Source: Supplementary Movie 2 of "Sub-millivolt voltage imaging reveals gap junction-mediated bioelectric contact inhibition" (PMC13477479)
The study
The authors engineered a green genetically encoded voltage indicator, rEstus2s, and use it to film spontaneous membrane potential changes in non-excitable cultured human cells, alone or in contact with neighbours, and to ask how ion channels and gap junctions affect them.

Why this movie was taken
It compares unstimulated confluent cultures of five cell lines stably expressing rEstus2s. Panels, left to right, as labelled: HEK293T, HaCaT (non-cancerous keratinocytes), MCF-7 (breast cancer), PANC-1 (pancreatic ductal adenocarcinoma) and A375 (melanoma). Green is rEstus2s fluorescence, from a sensor with a membrane voltage-sensing domain; it gets dimmer when a cell depolarises and brighter when it hyperpolarises. Baseline brightness also varies with expression level. Widefield epifluorescence at room temperature (23 °C); the methods suggest 10 images per second, but this is not stated for the movie itself. The printed clock runs from 0.0 to about 60.8 s. A scale bar is at lower right of the last panel; its value is hard to read (possibly 50-80 µm).

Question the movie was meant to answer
Does the fluorescence of cells in each confluent culture change over time, and if so, in which cells, in which direction, and how are changes in neighbouring cells related?

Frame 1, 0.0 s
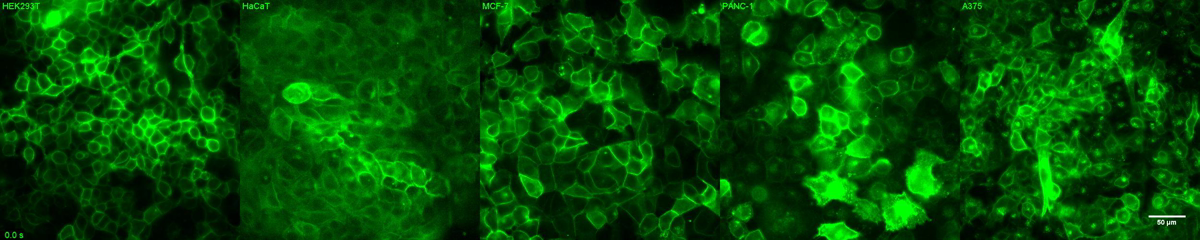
Each of these five human cell lines sets its resting membrane potential through pumps that maintain ion gradients and a few channels that leak them, K⁺ channels pulling it negative and Na⁺, Cl⁻ or nonselective conductances pushing it up. Such cells fire no classical action potentials, but their high input resistance means that a few channels opening or closing can shift the voltage by many millivolts. Where gap junctions join neighbours, current can spread and cells may shift together. The experiment asks whether this happens without stimulation.

rEstus2s sits in the plasma membrane, so it outlines cells packed against one another, most clearly in HEK293T and MCF-7, where shared borders carry the sensor of both neighbours. HaCaT cells form a continuous sheet with a hazier signal, probably from overlapping cells and out-of-focus light. PANC-1 cells range from very bright to barely visible, which at this point most likely reflects expression. In A375, many cells also hold bright clusters beside the nucleus, probably sensor in Golgi or endosomes, which would not report surface voltage and would dilute the measured change.

One frame gives no voltage: a bright cell may be hyperpolarised or simply express more sensor. It is the baseline against which each cell must be compared with itself.

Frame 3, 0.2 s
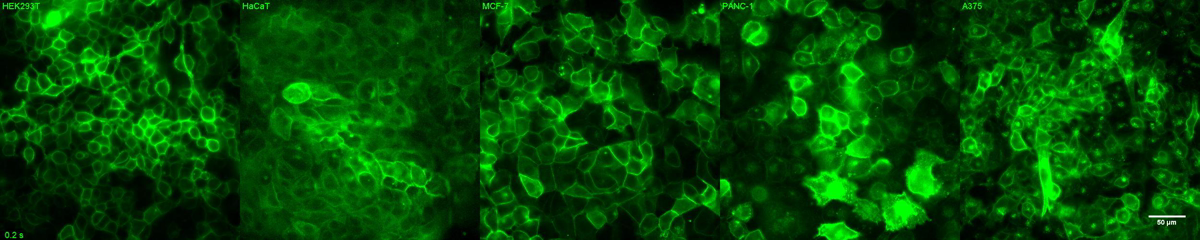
No cell in any of the five cultures makes a voltage shift of its own over these 0.2 s, because neighbouring cells keep their brightness relative to one another. All five cultures do dim together, by about 3% in HEK293T and up to about 6% in the HaCaT sheet. These are five separate dishes, so their membranes cannot have depolarised in concert. The start of illumination, which bleaches some sensor or shifts it to a dimmer state, is the better explanation, and a small true voltage change hidden beneath it could not be told apart.

The stillness says only that inward and outward currents were close to balance in most cells over this moment. A non-excitable cell's membrane typically charges over tens of milliseconds or longer, so 0.2 s could capture a fast channel-driven step, but slower drifts or occasional transients would need seconds to show. The uneven brightness in PANC-1 also persists, which fits differences in expression but does not rule out stable differences in resting potential.

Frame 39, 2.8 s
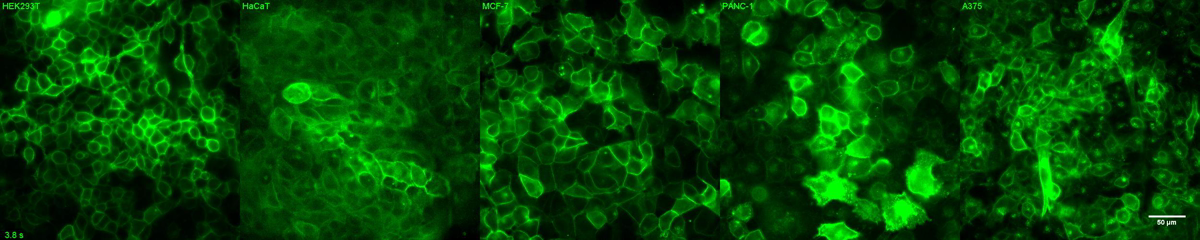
In PANC-1, a group of touching cells hyperpolarises together just before 3.8 s on the printed clock. The spread cell with a spiky margin and the tightly joined cells beside it begin to brighten at about 3.0 s and are near their peak by 3.8 s, the spread cell's margin gaining close to 10% while the culture as a whole is fading. Neighbouring PANC-1 cells outside the group do not follow, so the lamp is not the cause. A rise of about a second is slow for membrane charging and suggests a K⁺ conductance turning on progressively, though closure of a depolarising leak would look the same. The simultaneous start suggests gap junctions sharing one current.

In A375, an elongated cell with branching processes, next to a rounder cell, dims by about 30% in the first 2 s while that neighbour loses about 7%, so it probably depolarises on its own. A few MCF-7 cells make separate shifts of some 4%. HEK293T cells hold steady. HaCaT cells and their haze fade together, most simply by bleaching.

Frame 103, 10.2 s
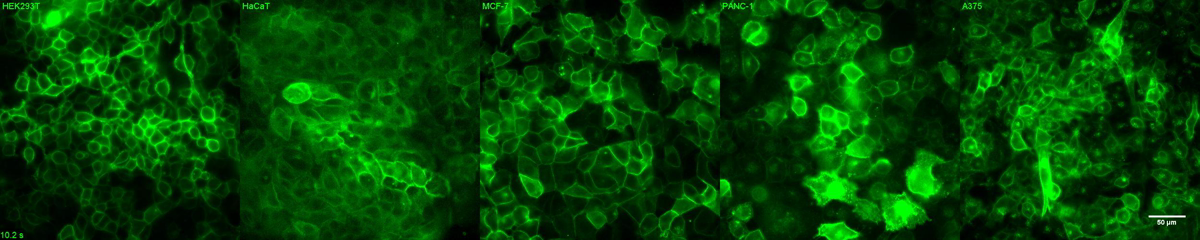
The PANC-1 group completes one shared hyperpolarisation. Its brightness peaks at about 4.6 s, roughly 10% above baseline at the margin of the spiky spread cell, then decays by half at about 6.8 s and is almost back by 8-9 s. The tightly joined cells and fainter cells touching them rise and fall in step, with no delay resolved at 0.2 s. Such tight timing across a group more than 100 µm long is hard to get from independent channels and suggests strong electrical coupling. The fast rise and slower decline would fit K⁺ channels opening during a Ca²⁺ rise and closing as Ca²⁺ is cleared, but Ca²⁺ is not imaged. A separate PANC-1 cell outside the group slowly brightens on its own schedule, probably uncoupled from it.

Many MCF-7 cells also change voltage, but each at its own time: one brightens by several percent near 5 s, dims near 8 s and recovers by 10 s, while most neighbours do otherwise. HEK293T cells stay flat within about 1%, and HaCaT shows no individual events. All cells keep their shapes and positions, so movement does not explain these changes.

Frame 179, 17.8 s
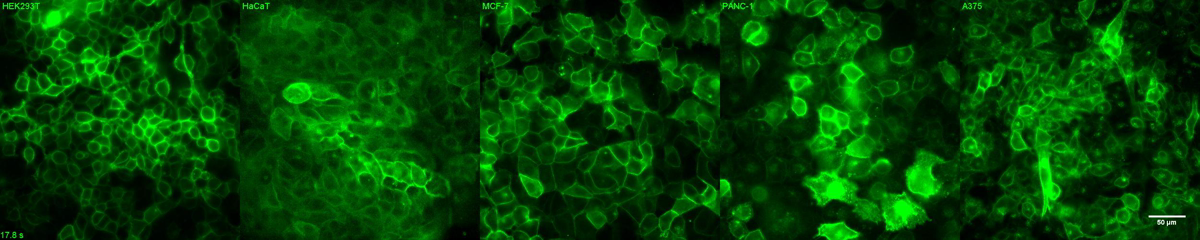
The PANC-1 group hyperpolarises together a second time. Its shared rise passes half-height at about 12.0 s, peaks at 13.0 s about 9% above baseline in the spread cell's margin, and has mostly decayed by 16-17 s. The first rise passed that point at 3.4 s, so the two are about 8.6 s apart. A repeat with the same fast upstroke and slower decline, in the same cells, points to a cycle rather than a chance channel opening. A Ca²⁺ oscillation that periodically opens K⁺ channels is one candidate. In other work, PANC-1 cells express abundant BK Ca²⁺-activated K⁺ channels [PMC8656804] but little or no KCa3.1 [PMC10671816]; this movie does not show which channel acts.

The separate PANC-1 cell near the edge of the field stays bright through both the rise and fall, so it follows its own voltage. In MCF-7, many cells drift up or down by 3-7% out of step with one another, as expected if each has its own active conductances and only weak links to its neighbours. HEK293T, HaCaT and most A375 cells show no comparable individual change.

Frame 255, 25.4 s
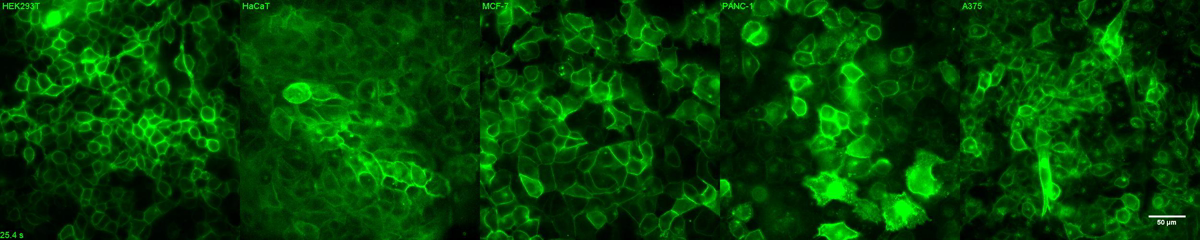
The PANC-1 group hyperpolarises together a third time, half-way up at about 20.8 s, about 8.8 s after the previous rise, peaking near 22.2 s and half decayed by 24.4 s. The nearly constant interval strengthens the idea of a shared rhythm. As the group brightens, the PANC-1 cell outside it does the opposite: it dims by about 15% between about 21 and 22 s and stays dim, a probable lasting depolarisation. Opposite changes within one field rule out the lamp, and suggest this cell is not electrically joined to the group.

In MCF-7, one cell makes a brief depolarisation, dimming by about 17% from 23 s, reaching its lowest point at 24 s and recovering by about 25.5 s, while the cells around it show no matching dip. A depolarising channel opening briefly, or a K⁺ conductance closing, could do this. In other work, transient hyperpolarisations occurred in about 7% of MDA-MB-231 breast cancer cells [PMC9652252]; here the large MCF-7 event goes in the opposite direction. HEK293T, HaCaT and most A375 cells remain quiet.

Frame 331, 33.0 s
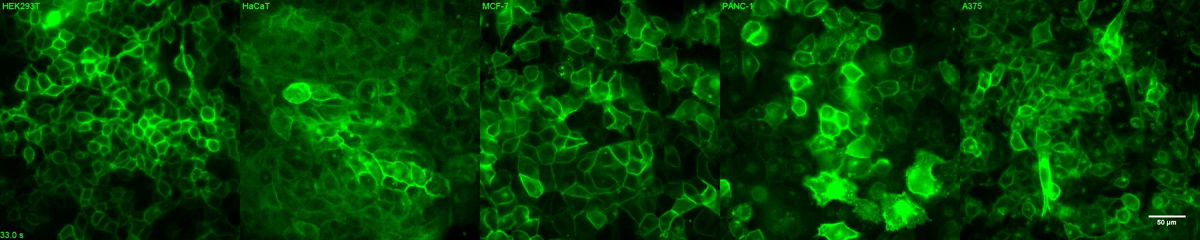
The PANC-1 group hyperpolarises a fourth time, half-way up at about 30.2 s and peaking at 31.4 s about 11% above baseline, the largest cycle so far. The previous gap was 8.8 s and this one 9.4 s. In a coupled group, current from a few driver cells can carry the rest, or many weak oscillators can be held in phase; the simultaneous rises do not separate these.

In A375, the elongated cell with branching processes brightens by about 15% between about 28.8 and 30 s and returns by 31 s, a probable brief hyperpolarisation, while the rounder cell against it stays flat. In MCF-7, two adjoining regions, perhaps one elongated cell or a coupled pair, dim by about 10% near 32.2 s and recover within two seconds; most other cells change at other times.

HEK293T cells stay quiet. In earlier rEstus work, small groups of coupled HEK293T cells fluctuated but confluent ones did not, and the authors proposed that many joined membranes act as one large capacitor that damps fast changes [PMC11132041]. That could apply here, but so could a true lack of channel events.

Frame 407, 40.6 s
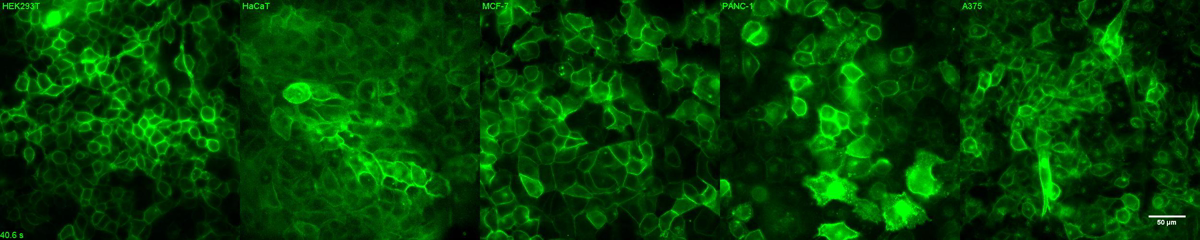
In MCF-7, one cell at the border of the field hyperpolarises strongly: from about 35 s it brightens by roughly 45% within a second or so, holds for about two seconds and is back near baseline by 39 s. Most cells close by show no comparable change, so little of its current reaches them. In other work, many proliferating and cancer-derived lines rest well positive of the K⁺ equilibrium potential, so opening K⁺ channels has ample driving force to do this; closure of a depolarising leak is the alternative.

In A375, the elongated cell with branching processes now makes repeated brief hyperpolarisations, at about 33.4, 34.6 and 39 s, of roughly 20-35% above its dim level, while the round cell beside it stays flat. Its K⁺ or leak conductance is probably switching back and forth.

The PANC-1 group has come down from its fourth shared hyperpolarisation, and from about 38 s starts a fifth, rising more slowly than before and half-way up at 39.6 s. The rhythm continues but its upstroke has weakened. HEK293T and HaCaT cells stay quiet.

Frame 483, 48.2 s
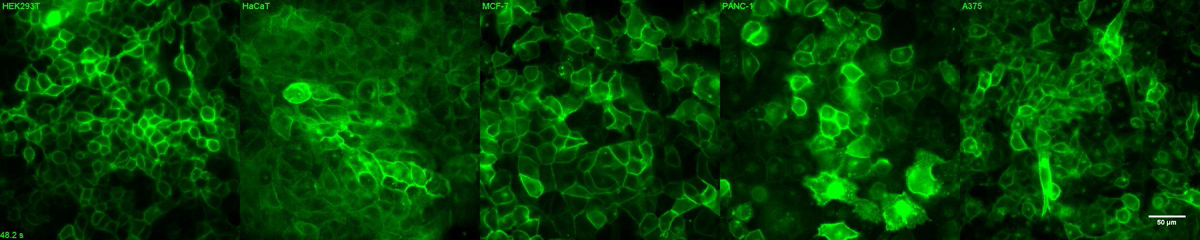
In A375, the elongated melanoma cell with branching processes, lying against a rounder cell, hyperpolarises further and holds it longer. After a brief rise at about 41 s, it climbs from about 42 s and by 48.2 s is some 65% brighter than at 40 s, in its membrane and processes alike, while its shape and position hold. The brief rises it made over the previous ten seconds have grown into a sustained shift, as if the same conductance, perhaps Ca²⁺-activated K⁺ channels, now stays open. Closure of a depolarising leak would look the same, and the frames show neither channels nor Ca²⁺. The adjoining round cell shows no comparable rise, which suggests weak coupling between these two.

The PANC-1 group reaches its fifth shared peak at about 41.4 s, smaller at about 6%, and decays by half at 43.8 s. The PANC-1 cell outside it brightens between about 42 and 44 s, probably hyperpolarising while the group declines. In MCF-7, one cell dims by about 20% near 47 s and recovers within a second, without its neighbours. HEK293T and HaCaT cells stay quiet.

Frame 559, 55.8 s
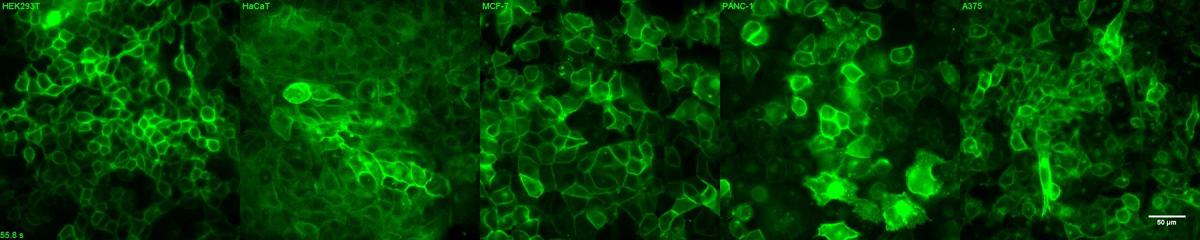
The A375 cell that hyperpolarised keeps its brightness until about 53 s, then loses most of it, reaching its dim level near 54.8 s, and partly brightens again by 55.8 s. The sustained shift therefore lasted about ten seconds and reversed, so the underlying conductance can switch both on and off. Ca²⁺ rising and being cleared around K⁺ channels could do this, as could a depolarising leak that closes and reopens. The rounder neighbour stays flat throughout, consistent with weak coupling.

The PANC-1 group makes a sixth shared hyperpolarisation, half-way up at 48.8 s, peaking at about 50.2 s and half decayed by 53.4 s. It again follows the previous rise by about 9 s, so the rhythm survives although its amplitude, about 7%, is below that of the first four cycles.

In MCF-7, a cell that dimmed briefly near 47 s does so again near 48.6 s, while the cell touching it dims by about 15% between 48 and 50 s and stays dim. Two different time courses across one contact argue against strong coupling. HEK293T and HaCaT cells stay quiet.

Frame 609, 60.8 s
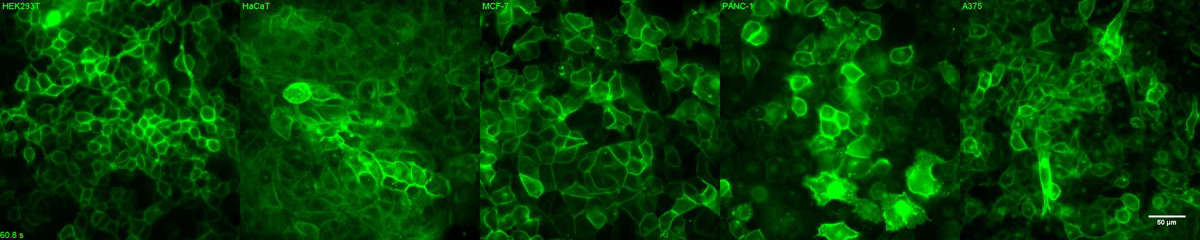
The PANC-1 group ends the recording in its seventh shared hyperpolarisation, half-way up at about 57.8 s and peaking near 59.4 s. Seven cycles in a minute, 8.6-9.4 s apart, in the same touching cells, indicate a sustained rhythm carried by an electrically coupled group. Coupling is inferred from the timing: no junction was blocked here, and a shared chemical signal is possible, though it would probably show delays.

The A375 cell brightens again to about 58.5 s and then fades to well below its level at 48 s, so it fluctuates rather than latching. In MCF-7, the cell at the border of the field that brightened strongly near 36 s does so again at about 57.5-59 s, by about 25%, again without most of its neighbours. Many other MCF-7 cells keep drifting separately.

Over the minute, three patterns appear: shared rhythm in PANC-1, independent events in MCF-7 and in one A375 cell, and quiet in HEK293T and HaCaT. Quiet could mean few channel events or a coupled sheet that averages them away; these frames do not separate the two.

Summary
Each cell's membrane potential reflects a balance between K⁺ efflux and depolarising leaks, maintained by ion pumps. With few channels open, a small conductance change can shift voltage by many millivolts, and gap junctions, where present, spread that current to neighbours. rEstus2s in the plasma membrane reports shifts against each cell's own baseline.

In PANC-1, a group of touching cells hyperpolarises together seven times, with rises half-way up at about 3.4, 12.0, 20.8, 30.2, 39.6, 48.8 and 57.8 s. Brightness climbs over about one second in the first four cycles, more slowly later, and decays over several seconds, by about 6-11% at the margin of one spread cell. A PANC-1 cell outside the group follows its own slow course. In MCF-7, many cells change voltage at different times, in both directions: one dims by about 17% at 24 s, another brightens by about 45% at 35-38 s and again near 58 s. In A375, one elongated cell dims at the start, makes brief hyperpolarisations from about 29 s, holds a large one from about 42 to 53 s, then falls, partly recovers and falls again. HEK293T shows no clear event. HaCaT fades, mostly in the first seconds, then brightens very slightly from about 20 s as a whole sheet. All five cultures fade at the onset of recording, which reflects illumination rather than voltage.

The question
Yes, fluorescence changes over time in three of the five cultures. PANC-1: repeated hyperpolarisations shared by the group; compare 2.6 with 4.6 s, 11 with 13 s and 29 with 31.4 s. Core members rise with no delay resolved at 0.2 s (correlation about 0.97-0.99), and cells further out follow more weakly, which suggests strong electrical coupling. MCF-7: frequent single-cell hyperpolarisations and depolarisations, little related between neighbours; see 22.6, 24 and 25.4 s. This agrees with earlier rEstus work that found weak coupling in MCF-7 [PMC11132041]. A375: one very active cell whose adjoining cells stay nearly flat; see 38, 41, 48 and 55 s. Earlier work found strong coupling in A375 clusters [PMC11132041], so this cell may be an uncoupled exception. HEK293T and HaCaT: no individual events above about 3%. Coupled confluent sheets may damp fluctuations, so quiet does not mean that channels are silent. One field per line cannot rank the lines.

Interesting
First, the PANC-1 rhythm keeps nearly constant intervals of 8.6-9.4 s. It could be a Ca²⁺ oscillation opening K⁺ channels across a coupled group. PANC-1 is reported to express BK channels strongly [PMC8656804] but little or no KCa3.1 [PMC10671816], so BK is a candidate if local Ca²⁺ is high enough. I have high confidence in the rhythm, moderate in coupling and low in the channel. Test with simultaneous Ca²⁺ imaging, paxilline and gap-junction block.

Second, the rhythm includes both very bright and faint cells but skips another nearby cell. Cx43 expression in cultured PANC-1 is reported as modest [PMC5507299], so junctions may be patchy and divide one culture into electrical islands. Confidence is moderate. Test by dye transfer or by stepping the voltage of one cell, then staining connexins.

Third, the A375 cell passes from brief hyperpolarisations into one lasting about ten seconds, then falls and flickers again. Accumulating Ca²⁺ might hold K⁺ channels open longer at each opening until it is cleared. I am confident of the event, not of the mechanism. Test with Ca²⁺ imaging, K_Ca blockers and longer recording.

